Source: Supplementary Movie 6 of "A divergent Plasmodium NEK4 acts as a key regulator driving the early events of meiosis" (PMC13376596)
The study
The authors work with Plasmodium berghei, a rodent malaria parasite. After fertilisation the round zygote begins meiosis and, over about 24 h, turns into an elongated, motile ookinete. They use live imaging, expansion and electron microscopy, a gene knockout and omics to ask what the protein kinase NEK4 does in this period.

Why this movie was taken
It looks at a candidate motor protein, the zygote-ookinete specific dynein heavy chain DHC3, in living zygotes. The parasites carry DHC3 tagged with GFP at its own gene (green); they are not NEK4 knockouts. Hoechst stains DNA (blue). Single panel showing both colours merged. Filming starts 3 h after gametocyte activation; the printed clock (min:s) counts from the start of filming and runs from 00:00 to 13:10 over 80 frames, so about 10 s per frame if evenly spaced. Played at 50 times real speed. Scale bar 5 µm.

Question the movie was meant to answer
Where in the zygote is the tagged dynein, and what, if anything, happens to it and to the nucleus over time?

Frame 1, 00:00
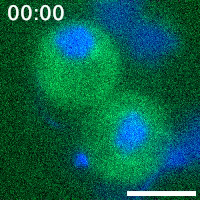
These are two round *P. berghei* cells about 6 µm across, presumably zygotes a couple of hours past fertilisation. In other work, the zygote nucleus replicates its DNA for meiosis during these first hours, within an intact nuclear envelope, before the cell builds an apical end and grows out into an ookinete. Dynein heavy chains are the ATP-burning subunits that walk toward microtubule minus ends. A dynein anchored at the cell cortex or nuclear envelope can therefore pull on microtubules and move a nucleus, as in the meiotic "horsetail" movement of fission yeast. The movie asks whether DHC3 sits where it could do such work here.

At the start, DHC3-GFP fills the cytoplasm of both cells as a grainy haze, with no distinct spot or filament, so most of it is probably soluble or spread too thinly to resolve. It is slightly stronger beside the upper cell's nucleus, a hint of local enrichment that noise prevents me from calling a focus. Each cell has one compact Hoechst-stained nucleus: the upper one is rounded and pressed near the cell edge, while the lower is more internal and tapers at one end, a shape that could reflect pulling, though one frame cannot show it. The small DNA body outside and the blurred Hoechst patches lack clear DHC3 and probably belong to other cells or remnants.

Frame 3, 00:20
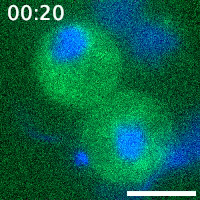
Both nuclei are moving and changing shape inside cells that stay in place, so forces are probably acting on each nucleus rather than carrying the whole zygote. The lower nucleus travels about 0.8 µm in 20 s, about 0.6 µm of it in the first 10 s, while the small DNA body outside stays still. The upper nucleus slides about 0.4 µm along the cell edge and becomes a tilted oval. That is tens of nanometres per second, fast for undirected drift of so large an organelle, and within reach of a microtubule motor. A cell rolling in place could also shift a nucleus.

The lower nucleus keeps its tapered end behind it at 00:10, then becomes blunter by 00:20. If the taper marks a tether, it was resisting or letting go rather than leading the move, although a tilt out of focus would look similar.

DHC3-GFP remains mainly cytoplasmic, but at 00:10 it forms a thin arc on the upper nucleus's rim, brighter than the surrounding haze, and a fainter spot near the lower nucleus's tapered tip. The spot is gone by 00:20, so one frame cannot establish a motor site there. By 00:20 a small DHC3 spot also shows at the edge of one blurred Hoechst patch outside, probably a third cell. A link between any of these and the movement is unproven.

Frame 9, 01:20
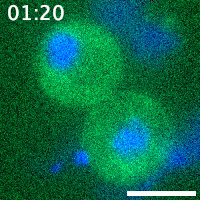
The two nuclei now behave differently, which argues against stage drift and suggests that each cell generates its own intermittent forces. The upper nucleus slides about 0.8 µm along the cell edge, mostly before 00:40, then nearly stalls and settles into an upright oval. The lower nucleus barely travels but keeps changing outline: its long axis swings, and by 01:10 a fainter Hoechst lobe bulges from the side facing away from the small DNA body. Shifting microtubule pulls on the envelope could do this, as could an irregular nucleus rotating through the focal plane.

DHC3 stays enriched on the upper nucleus's rim as a broad cap on the side the nucleus has just left. It is brighter than the cytoplasm around it, so a soluble pool filling vacated space would not explain it; DHC3 held at the envelope would. In the lower cell DHC3 is broadly stronger on one side of the nucleus, opposite the lobe, but forms no focus that marks a pulling site. The third cell's spot persists.

Outside, a thin Hoechst thread lies beside the upper cell at 00:20, and from 00:30 one appears beside the small DNA body, curved differently from frame to frame. It could be a leftover male gamete still moving, or a loose DNA strand.

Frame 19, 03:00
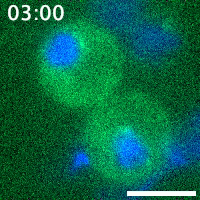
DHC3 now concentrates at the edge of both nuclei, the right place to connect nucleus and microtubules. In the upper cell, the DHC3-GFP rim patch persists, brightens after 02:00 and shifts from near the cell edge towards the cell interior by 03:00. That nucleus hardly travels but becomes rounder, so a patch alone does not produce large movement.

The lower nucleus turns instead: its long axis swings through roughly 85–100° between 01:20 and 02:30, in one direction, while its cell stays put. From 01:30 a faint, broad DHC3 enrichment tends to keep to one end of that axis and turns with it, so the site is probably attached to the nucleus and carried round as it rotates. The signal is weak enough that this rests on the whole series rather than on any one frame. By 02:50 the same end is pointed and overlapped by DHC3, and by 03:00 the nuclear body has shifted about 0.5 µm away from it in 20 s. Dynein holding or pulling that end through microtubules would fit, but microtubules are unlabelled, and an irregular nucleus turning in depth could mimic part of this. Most DHC3 remains cytoplasmic.

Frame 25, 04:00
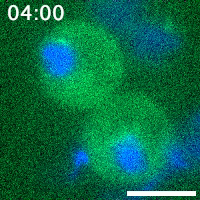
The upper nucleus and its DHC3 patch now move together, consistent with a motor-bearing site on the nuclear envelope, though the order of events does not show simple towing. Until 03:30 the nucleus hardly travels and the patch stays on its interior-facing rim. The patch then swings about 60° around the rim, reversing its earlier inward shift. The nucleus moves roughly 0.8 µm along the cell edge, over half of it in the last 10 s, at around 50 nm/s.

By 04:00 DHC3 sits behind the moving nucleus. In the lower cell DHC3 strengthens at the nucleus's tapered end, brightest near 03:30, and spreads along the rim as a cap covering a fifth to a quarter of its outline rather than a point. A motor pool lining part of the envelope, or a site seen out of focus, would both look like this. That cap also trails, as the nucleus drifts about 0.4 µm with its orientation broadly kept. DHC3 there could be holding the nucleus back or turning it while force comes from elsewhere, such as microtubules pushing or other dynein too sparse to see. The patch might instead be sliding over the envelope, because a nearly round nucleus hides its own rotation.

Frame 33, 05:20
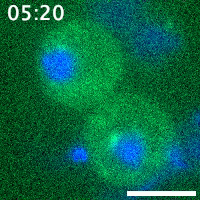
DHC3 in the lower zygote has now gathered into a compact focus on the nuclear rim, strengthening the case for a discrete motor site there. The focus becomes clear at the tapered tip by 04:40 and sits at or just beyond the edge of the Hoechst-stained DNA, as expected for the nuclear envelope or a microtubule-organising centre embedded in it. Clustering or a return to focus could both explain its brightening.

Between 04:50 and 05:20 the focus travels about 1.2 µm around the rim, at roughly 40 nm/s, towards the cell edge nearest the small DNA body. The nucleus moves about 0.5 µm inward only in the last 10 s, so DHC3 now lies at its side instead of trailing. That suits a site turning the nucleus or gliding over it better than simple towing.

In the upper zygote the DHC3 patch makes a quick excursion: it jumps about 50° around the rim to the edge-facing side by 04:20, roughly 1 µm in 10 s, nearly disappears at 04:30 and is back by 04:40. The nucleus shifts only about 0.2 µm meanwhile and creeps about 0.4 µm over the whole interval, so DHC3 position can change fast without matching nuclear travel. By 05:20 the patch lies behind the nucleus again and is fading.

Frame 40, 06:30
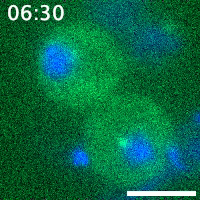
The DHC3 focus sweeps along the nuclear edge in both zygotes, with reversals in the lower one, which looks more like a motor site under alternating pulls than a one-way tow. In the lower cell it swings roughly 0.7 µm one way by 05:30, at about 70 nm/s, returns by 05:40, then makes a smaller swing out and back. At 05:30 it stands about 0.5 µm beyond the Hoechst-stained DNA, so the envelope may be drawn out there, although the envelope is unlabelled. Meanwhile the nucleus drifts about 0.7 µm the opposite way, mostly before 06:00, with DHC3 trailing again.

In the upper cell, DHC3 re-forms a clear focus by 05:40, so its earlier fading was not a lasting loss. It holds its place with little net movement until 06:10, then moves about 45° around the rim to the interior-facing side by 06:30, while the nucleus shifts only about 0.4 µm over the interval. The nucleus may be rocking, or DHC3 gliding over it; microtubules pulling from opposite sides could drive either.

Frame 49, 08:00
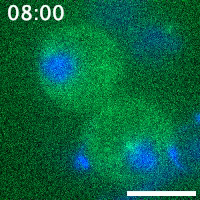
The two zygotes now differ: DHC3 sweeps around the upper nucleus but stays beside the same part of the lower one, so motor-site position and nuclear movement need not be locked together. In the upper cell, the DHC3 patch stays on the interior-facing rim until 07:00, then crosses a quarter turn or more towards the cell edge, becoming diffuse by 08:00. The nucleus slides about 0.5 µm along the edge, leaving DHC3 behind it again.

In the lower cell, the nucleus travels about 0.7 µm towards the nearer cell edge by 07:40 with the focus trailing it. Within the next 10 s it swings back and sideways by roughly 0.55 µm, while the focus moves only about 0.1 µm. The nucleus therefore turns some 25° about its DHC3 site, as if that point were held. The roughly kept spacing favours attachment to the envelope over a free cytoplasmic cluster. The focus dims and recovers, probably by leaving the focal plane, though motor exchange could contribute.

Repeated trailing suggests that DHC3 anchors or resists while force arises elsewhere, perhaps from pushing microtubules. The outside DNA body also shifts slightly, but the neighbouring elongated one does not, arguing against whole-field drift.

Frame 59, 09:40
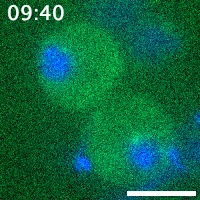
The lower nucleus keeps pivoting about its DHC3 focus, which is more like a moored organelle than a towed one. Until 09:10 the focus wanders over about 0.6 µm with little net travel, while the nucleus shifts about 0.4 µm towards the cell interior by 08:20, then partly back. Around 08:50 the focus stands about 0.2–0.3 µm farther from the DNA, hinting at tension on the envelope. It then swings roughly 25–30° along the rim by 09:20, at about 40 nm/s, and the nucleus ends near its 08:00 position. Opposing microtubule forces could produce such motion with little net travel.

In the upper cell the diffuse DHC3 sharpens again on the edge-facing rim, bright by 09:00. Ten seconds later the bright patch lies on the interior-facing rim, nearly 90° or about 1.7 µm away, while the nucleus moves about 0.4 µm along the cell edge towards the side where DHC3 had lain. Either the nucleus turned abruptly, or DHC3 swept or reassembled over it. DHC3 was ahead for that step, so trailing is not its fixed position, which weakens my idea that it mainly resists. By 09:40 this nucleus tapers at an end without clear DHC3, so tapering alone does not mark the motor site.

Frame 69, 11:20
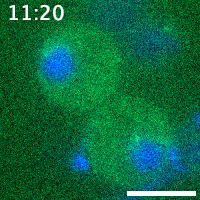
DHC3 now sweeps around the upper nucleus while the lower nucleus only rocks with its focus, so rotation and travel look separable. In the upper zygote, the DHC3 patch stays on the interior-facing side of the rim until 10:30, then reaches the side nearest the cell edge by 11:00. That is roughly a quarter turn in 30 s, about 60–70 nm/s along the rim, with little net nuclear travel. The nucleus loses its taper and rounds up. A rotating nucleus would carry an attached patch this way, but DHC3 gliding over the envelope remains possible.

In the lower zygote, the focus swings back and forth by roughly 20–30°. At 10:30 focus and nucleus shift together by about 0.3 µm, then largely return by 10:50 while the outside DNA body stays put. This supports attachment and opposing, probably microtubule-based, forces.

The third cell's DHC3 spot is still at the edge of its blurred Hoechst patch, where it has stayed in nearly every frame since 00:20. It shifts by less than about 1 µm, so it looks like a lasting site too, although that cell is out of focus.

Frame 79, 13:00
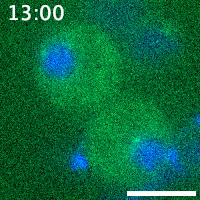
The zygotes are in a quieter phase, with DHC3 keeping its place on each nuclear rim while the nuclei creep and rock, so a lasting motor site need not mean constant vigorous movement. In the upper cell, the patch stays on the side nearest the cell edge apart from small swings. The nucleus moves about 0.3 µm along the edge by 12:10, roughly towards that side, then nearly stops, so DHC3 does not always trail.

In the lower cell, the focus wanders within about 0.4 µm. The nucleus then shifts about 0.3 µm, and from 12:20 its Hoechst signal stays joined to that of the elongated outside DNA body, after only brief near-contacts before. Blur or overlap is more likely than fusion. The nucleus also bulges towards that body, on the side opposite DHC3, though the overlap itself could produce this shape.

With the third cell's lasting spot, one DHC3 focus per nucleus looks likely. The cytoplasmic DHC3-GFP haze has lost about 40% of its brightness over 13 min, probably by bleaching, so later foci stand out partly because the haze around them has dimmed. Both nuclei move and turn but neither divides, which fits dynein-linked, horsetail-like movement, though microtubules are unlabelled and DHC3's role is untested here.

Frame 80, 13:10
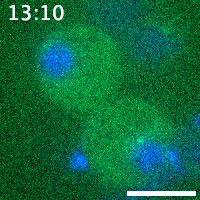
The lower zygote's DHC3 site is still shifting at the last time point while its nucleus stays almost in place, so the quieter phase is probably a balance of forces rather than a stop. The focus moves about 0.3 µm along the nuclear rim in 10 s, at around 30 nm/s, within its earlier range of wandering. A small turn of the nucleus or gliding over the envelope would both explain it. The nucleus's Hoechst signal still joins that of the elongated outside DNA body, only slightly less than before, so blur, overlap and real contact cannot be told apart here.

The upper nucleus rounds up and edges at most about 0.1 µm towards the cell boundary, no more than frame-to-frame jitter. Its DHC3 patch is fainter and more diffuse on the edge-facing rim, as in earlier fadings that reversed.

Overall, DHC3 is mostly cytoplasmic, with a small persistent pool at a mobile perinuclear site. That placement suits a role in moving the nucleus, but only disrupting DHC3 could show that it drives the motion.

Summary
Each zygote keeps most DHC3 in its cytoplasm and holds a small pool on the nuclear rim, while forces repeatedly move, turn and deform its nucleus. Both nuclei are moving by 00:20. The upper zygote shows a rim arc by 00:10 that persists, with brief fadings. In the lower one a faint enrichment appears to turn with one end of the nucleus from 01:30, overlaps its tapered end by 02:50, spreads as a cap near 03:30 and is a compact focus by 04:40.

From 04:00 the foci sweep along the rim, mostly at 40–100 nm/s, once covering about 1.7 µm in 10 s (upper, 09:10). They alternate between holding position, moving with the nucleus and swinging around it, and the last minutes are quieter. Each nucleus ends about 2 µm from its start: the upper makes nearly all its net travel by 06:30, while the lower continues towards its cell edge.

The probable system is a nuclear site under opposing microtubule forces, as in the dynein-driven horsetail movement of fission yeast (PMC4359684). Microtubules and the envelope are unlabelled here, and neither nucleus divides.

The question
The movie answers this partly. It locates DHC3 fairly clearly: a cytoplasmic haze plus usually one focus or cap beside each nucleus, best seen at 06:30 in the lower zygote and at 03:00 in the upper. The focus persists through fadings and changes position (lower zygote, 03:00, 06:30, 09:40, 13:10), and the nuclei move and change shape throughout. The haze loses about 40% of its brightness, probably by bleaching, so late foci stand out more easily.

The movie does not show that DHC3 causes this. In the lower zygote DHC3 trails the moving nucleus about twice as often as it leads; in the upper one the two are about equal. At 07:50 the lower nucleus swings about a nearly fixed focus. Nuclear rotation, gliding of DHC3 over the envelope and focus changes remain partly confounded. Loss or inhibition of DHC3 is needed to test causation.

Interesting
1. DHC3 forms a focus at or just outside the DNA edge, apparently one per nucleus; a third cell's spot, present from 00:20, hints at the same. The site could be a microtubule-organising centre in the envelope. In the study's EB1-GFP film a bright spot sits at the nuclear tip and runs ahead of it around the cell, and in *Plasmodium* EB1 binds along microtubules (PMC10499817), so a microtubule-rich nuclear pole is plausible. In the study's 5 h DHC3 film one nucleus carries two rim patches, so the site may divide. I am fairly confident of a focus in two cells, not of its identity. Imaging DHC3 with tubulin, centrin and nuclear-pore markers in 3D would test it.

2. Nuclear tapering and DHC3 position can separate: they coincide at 03:00 in the lower zygote but not at 09:40 in the upper. Other force sites, or chromatin rearrangement inside the envelope, could shape the DNA. My confidence is moderate, because tilt can mimic tapering and a bright DHC3 patch slightly extends the apparent DNA outline in a merged image. Fast 3D imaging of envelope and DNA, with and without microtubule drugs, would help.

3. The upper nucleus's net travel nearly ceases after 06:30, although rocking continues. It might have reached a preferred edge position, or light and Hoechst might have slowed it. My confidence in either cause is low. Longer tracking of many zygotes at several light doses, with a different nuclear marker, would distinguish them.

